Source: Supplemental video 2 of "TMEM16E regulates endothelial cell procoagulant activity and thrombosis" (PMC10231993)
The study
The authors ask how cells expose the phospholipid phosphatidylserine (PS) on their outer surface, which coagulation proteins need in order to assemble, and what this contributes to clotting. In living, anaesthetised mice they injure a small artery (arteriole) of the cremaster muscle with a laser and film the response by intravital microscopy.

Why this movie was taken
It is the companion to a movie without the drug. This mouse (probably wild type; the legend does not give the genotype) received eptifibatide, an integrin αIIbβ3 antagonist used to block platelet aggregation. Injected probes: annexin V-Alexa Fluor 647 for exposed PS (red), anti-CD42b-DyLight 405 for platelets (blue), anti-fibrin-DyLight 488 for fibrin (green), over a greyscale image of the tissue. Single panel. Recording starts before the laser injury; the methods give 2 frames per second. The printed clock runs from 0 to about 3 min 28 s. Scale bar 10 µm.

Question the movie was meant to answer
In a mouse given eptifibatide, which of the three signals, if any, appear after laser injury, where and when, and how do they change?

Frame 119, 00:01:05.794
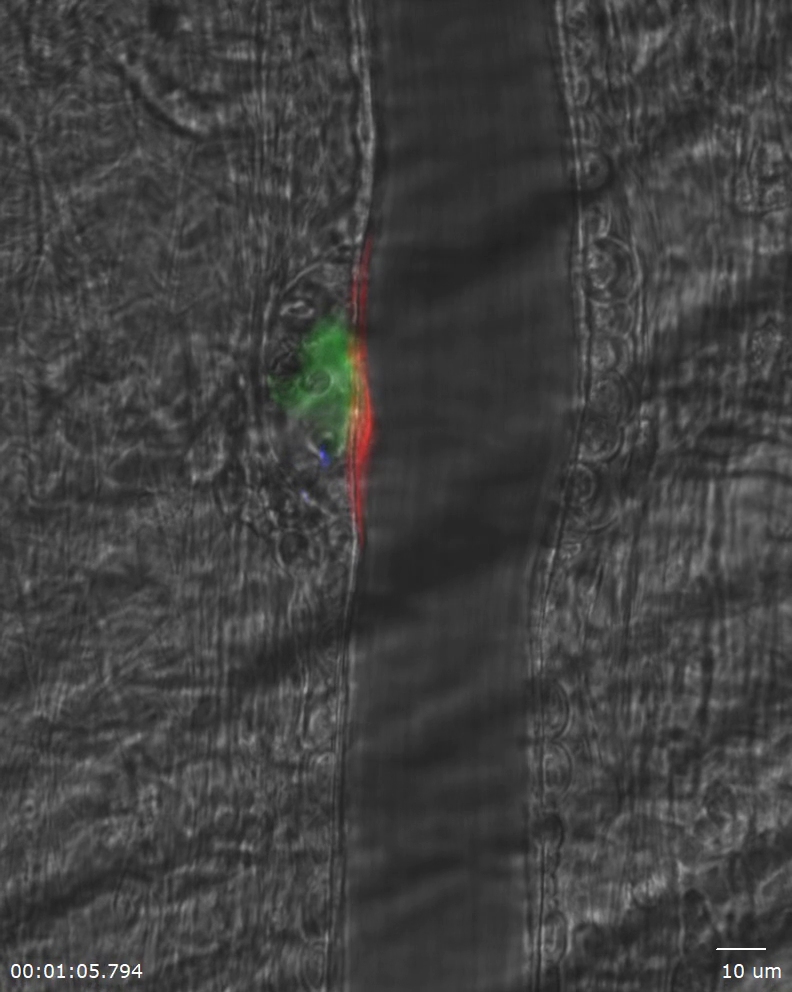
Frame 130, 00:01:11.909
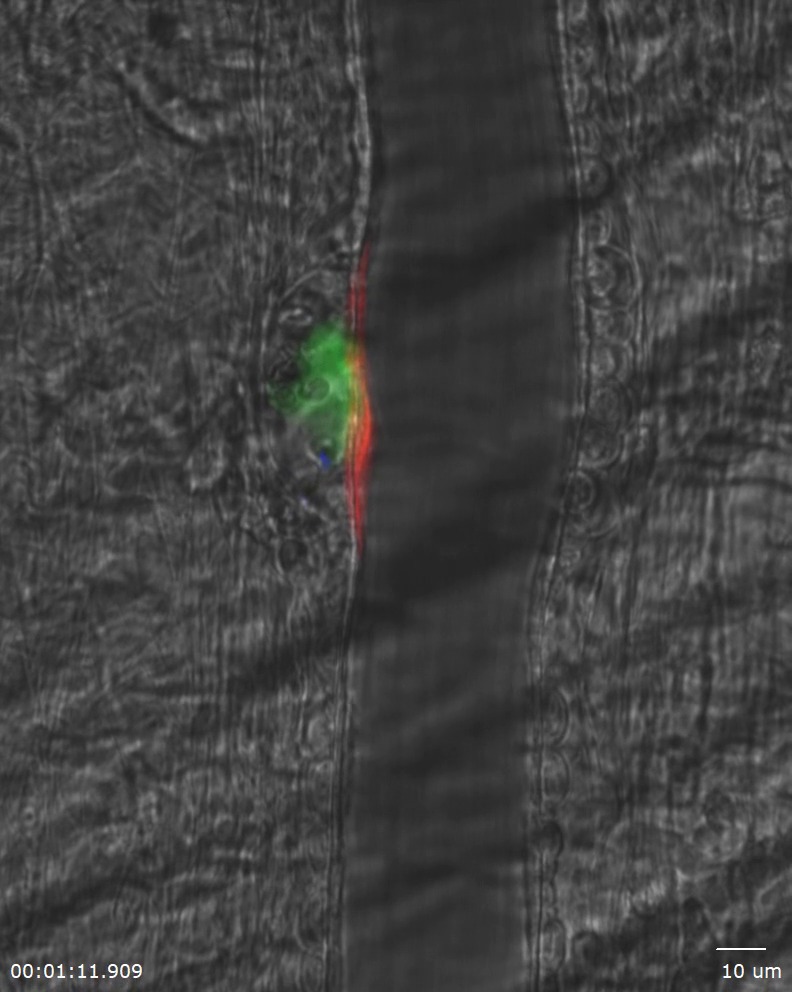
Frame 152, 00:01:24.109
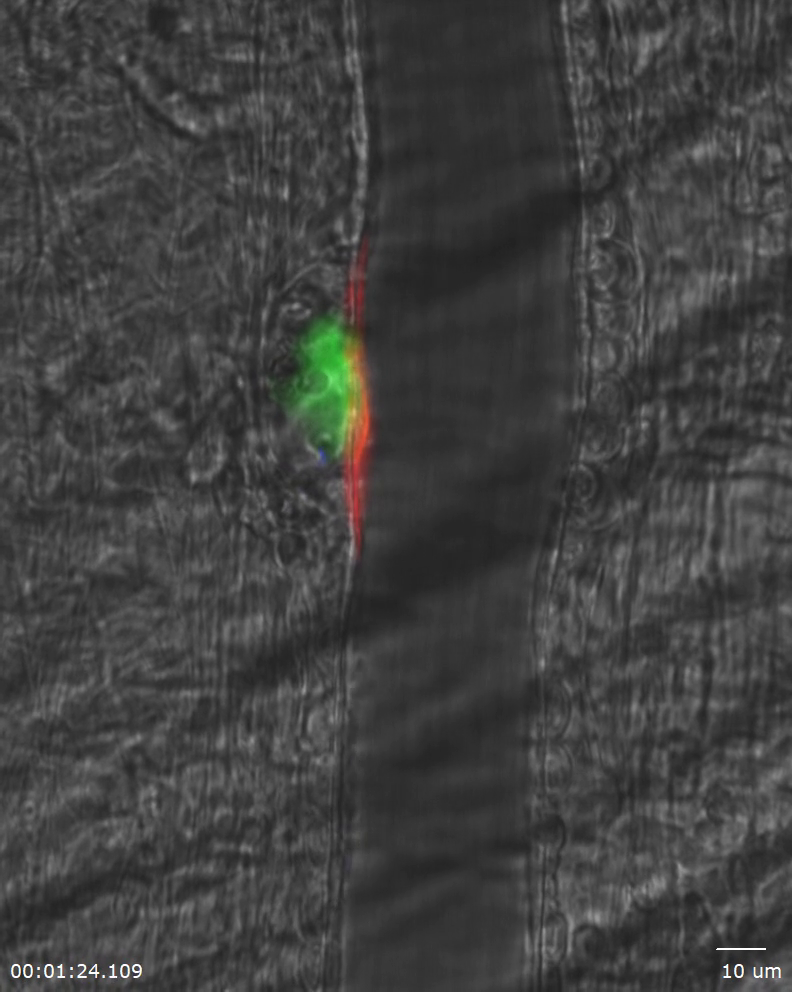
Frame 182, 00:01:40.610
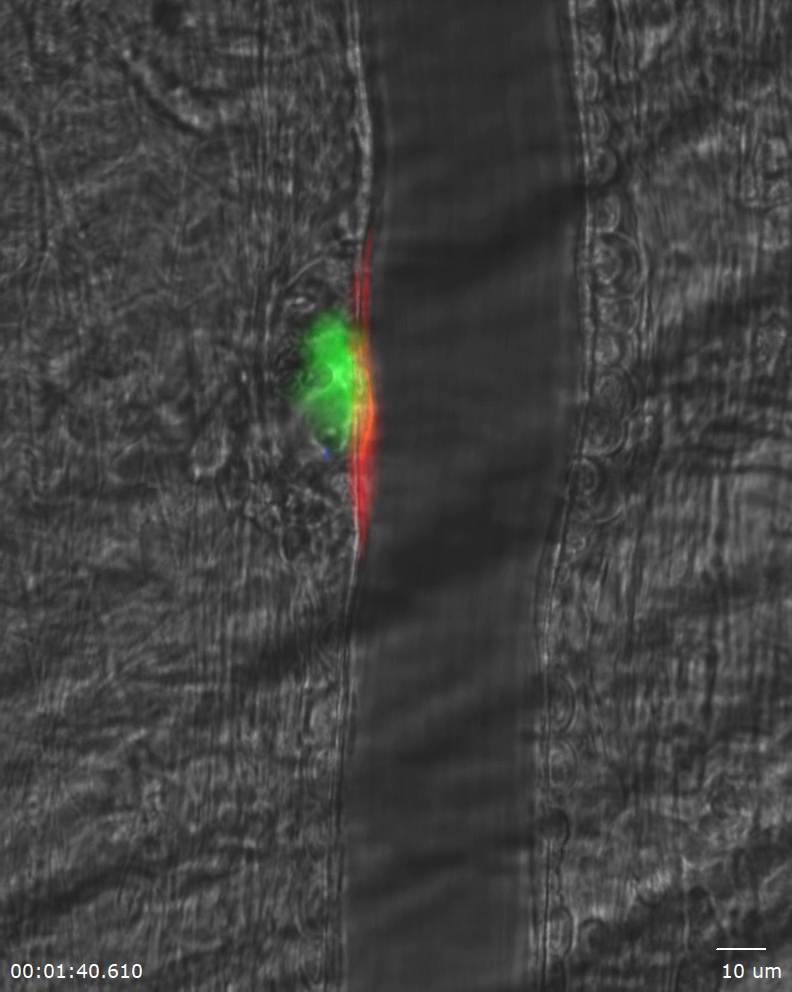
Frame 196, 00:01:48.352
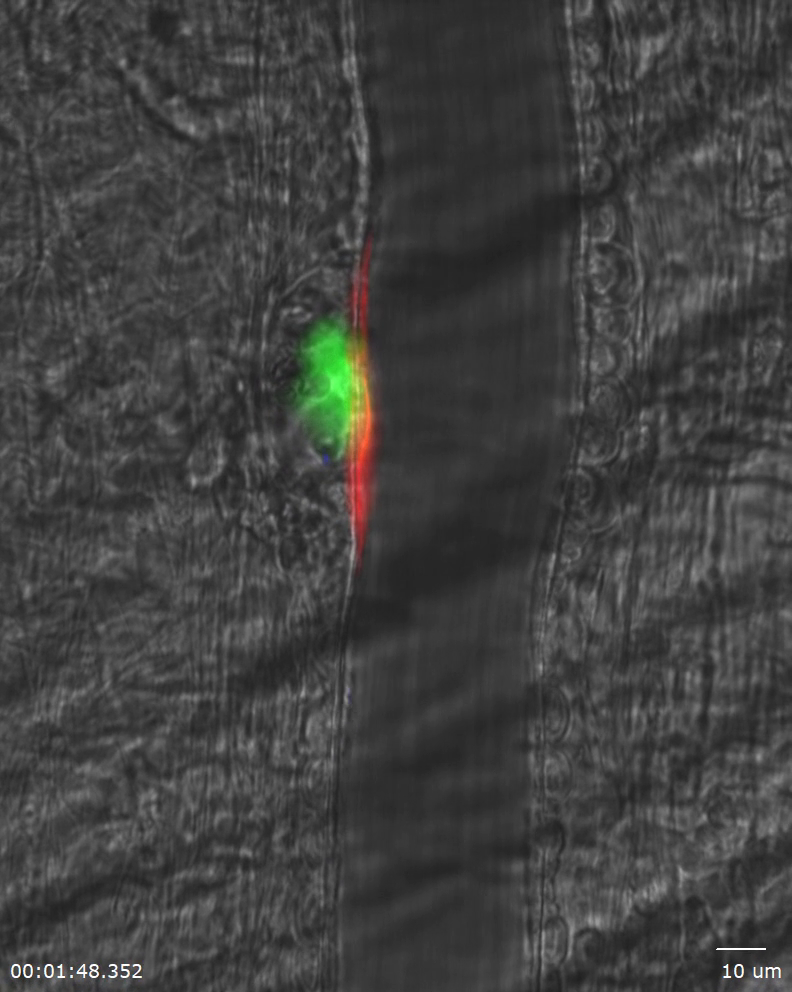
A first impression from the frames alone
The stretch of lining that gains the most PS signal never acquires detectable fibrin. Seen: fibrin stays beside the middle of the strip, while the downstream half fills in, keeps brightening after fibrin levels off and remains fibrin-free. Known: coagulation complexes need PS, but initiation also needs tissue factor, and flow removes thrombin. Inference: exposed PS is not the limiting factor in this stretch; tissue factor access, shelter from flow or local anticoagulants on intact endothelium may set the fibrin boundary. Slow annexin V binding could explain the late rise but not the lack of fibrin.

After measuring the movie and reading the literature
Exposed clotting lipid outside the fibrin zone
After a laser injury in a mouse given a drug that stops platelets clumping, the clotting lipid PS spreads along the artery wall well beyond the spot where fibrin forms, which the paper already shows and explains as PS being needed but not enough.

Phosphatidylserine (PS) is the membrane lipid on which clotting enzymes assemble. The tests that would show why fibrin stops (tissue factor, factor Xa/Va, thrombin, altered flow) cannot be run on these movies, so the cause is untested.

The first reader saw that, in this eptifibatide-treated mouse, the downstream part of the PS-positive artery lining brightened most yet never showed fibrin. Over frames 86 to 373 the pixels agree: fibrin-free rows 470-529 gain about 3,800-4,300 red units per row, against 2,200-3,400 beside fibrin. The order holds before clipping matters and after shifting for drift. Fibrin peaks at frame 288 and then falls about 11%, while downstream red keeps rising. Downstream green averages 0.47 grey levels, against 68 beside the fibrin.

Several measurements count against a strong claim. Before frame 86 the fibrin-bordering rows gained more, and dropping every pixel that ever clips removes the downstream lead. The brightest final rows carry fibrin. In the vehicle movie, the one other movie, the largest gain coincides with fibrin, and the downstream strip is weak beneath platelets. The display is thresholded and in one plane, so trace fibrin remains possible.

What repeats is simpler: PS lining without fibrin, in 2 of 2 movies and, by eye, in all 6 published series, some possibly the same injuries. The likeliest reason, inferred, is where the fibrin sits. Some 84-92% of it lies on the tissue side of the PS strip and close to the rows of the injury flash, in a pale pocket behind the wall. Plasma probably leaked there, met tissue factor and was sheltered from flow. A fibrin-free upstream stretch in both movies argues against washout as the only cause. But tissue debris also lies behind the fibrin-free strip, so visible damage alone does not explain it, and washout or endothelial anticoagulants may contribute. The late red rise could be slow annexin V binding.

So "PS alone is not enough" is supported; the reader's candidate mechanisms are not tested. The paper already says this: PS consistently extends proximal and distal to the ablation, fibrin also requires tissue factor, and PS is "necessary but not sufficient". Its fibrin signal tracks injury size while annexin V hardly does. The commentary draws the same conclusion from the opposite wall. Only the downstream-biased late gain is unprinted, and it rests on one vessel. The finding is real, but already shown and explained.

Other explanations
(1) Washout of thrombin or factor Xa by flow. For: luminal position, published modelling (abstract only). Against as sole cause: fibrin-free upstream stretch in 2 of 2 movies. Contributor, about 35%.
(2) Thrombomodulin or TFPI on endothelium suppresses fibrin. Untested; contributor, about 30%.
(3) Fibrin present below the display floor or out of plane. For: hard threshold, single plane, only annexin V rendered in 3D. Against: 99.9th percentile of green is 5 downstream vs 203 in the fibrin band. Trace fibrin possible; fibrin at the pocket's level about 5%.
(4) Annexin V itself blocks clotting where dense. For: this dose lowers fibrin (Supplemental Figure 6D, P = 0.033). Against: red is about as dense beside fibrin (mean 82 vs 88). About 5% as cause.
(5) Late red rise is slow probe binding or delivery, not new PS. Not excluded, about 30%; does not affect the missing green.
(6) The downstream lead in gain is one vessel's geometry. Likely, about 60%: it fails in the vehicle movie.
Contributors overlap, so figures do not sum to 100%.

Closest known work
Nearest: PMC10231993 (source, opened): same pattern and conclusion; lacks only a regional time course.
PMC10231982 (commentary, opened): PS spread to the opposite wall in about one-third of injuries "without platelet accumulation or fibrin formation, indicating that these processes require adhesion proteins or TF in addition to PS externalization". Same dissociation and explanation, opposite wall.
PMC13738708 (preprint, opened, abstract only): calcium spreads but PS stays with the wounded cell; conflicts with the source's spread, no fibrin boundary.
PMC2823678 (abstract in search only): modelled flow threshold for tissue-factor-initiated clotting.
PMC2861630 (abstract in search only): factor Xa, thrombin and fibrin on venous-shear thrombi.
Left as new: only the downstream-biased late gain, in 1 vessel, not repeated in the other movie.

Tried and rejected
Drift as cause of the pattern: shifting rows by 7 px either way keeps the order. Clipping as cause: the order holds over frames 86-225, with at most 63 clipped pixels at frame 225; excluding all ever-clipped pixels does remove the lead, so the size of the lead is uncertain. Repeated or spliced frames: none; only injury frames jump. Blind measure: the same measure reads 68 beside fibrin and 0.47 downstream. Two searches for in vivo prothrombinase mapping in the laser model found none.

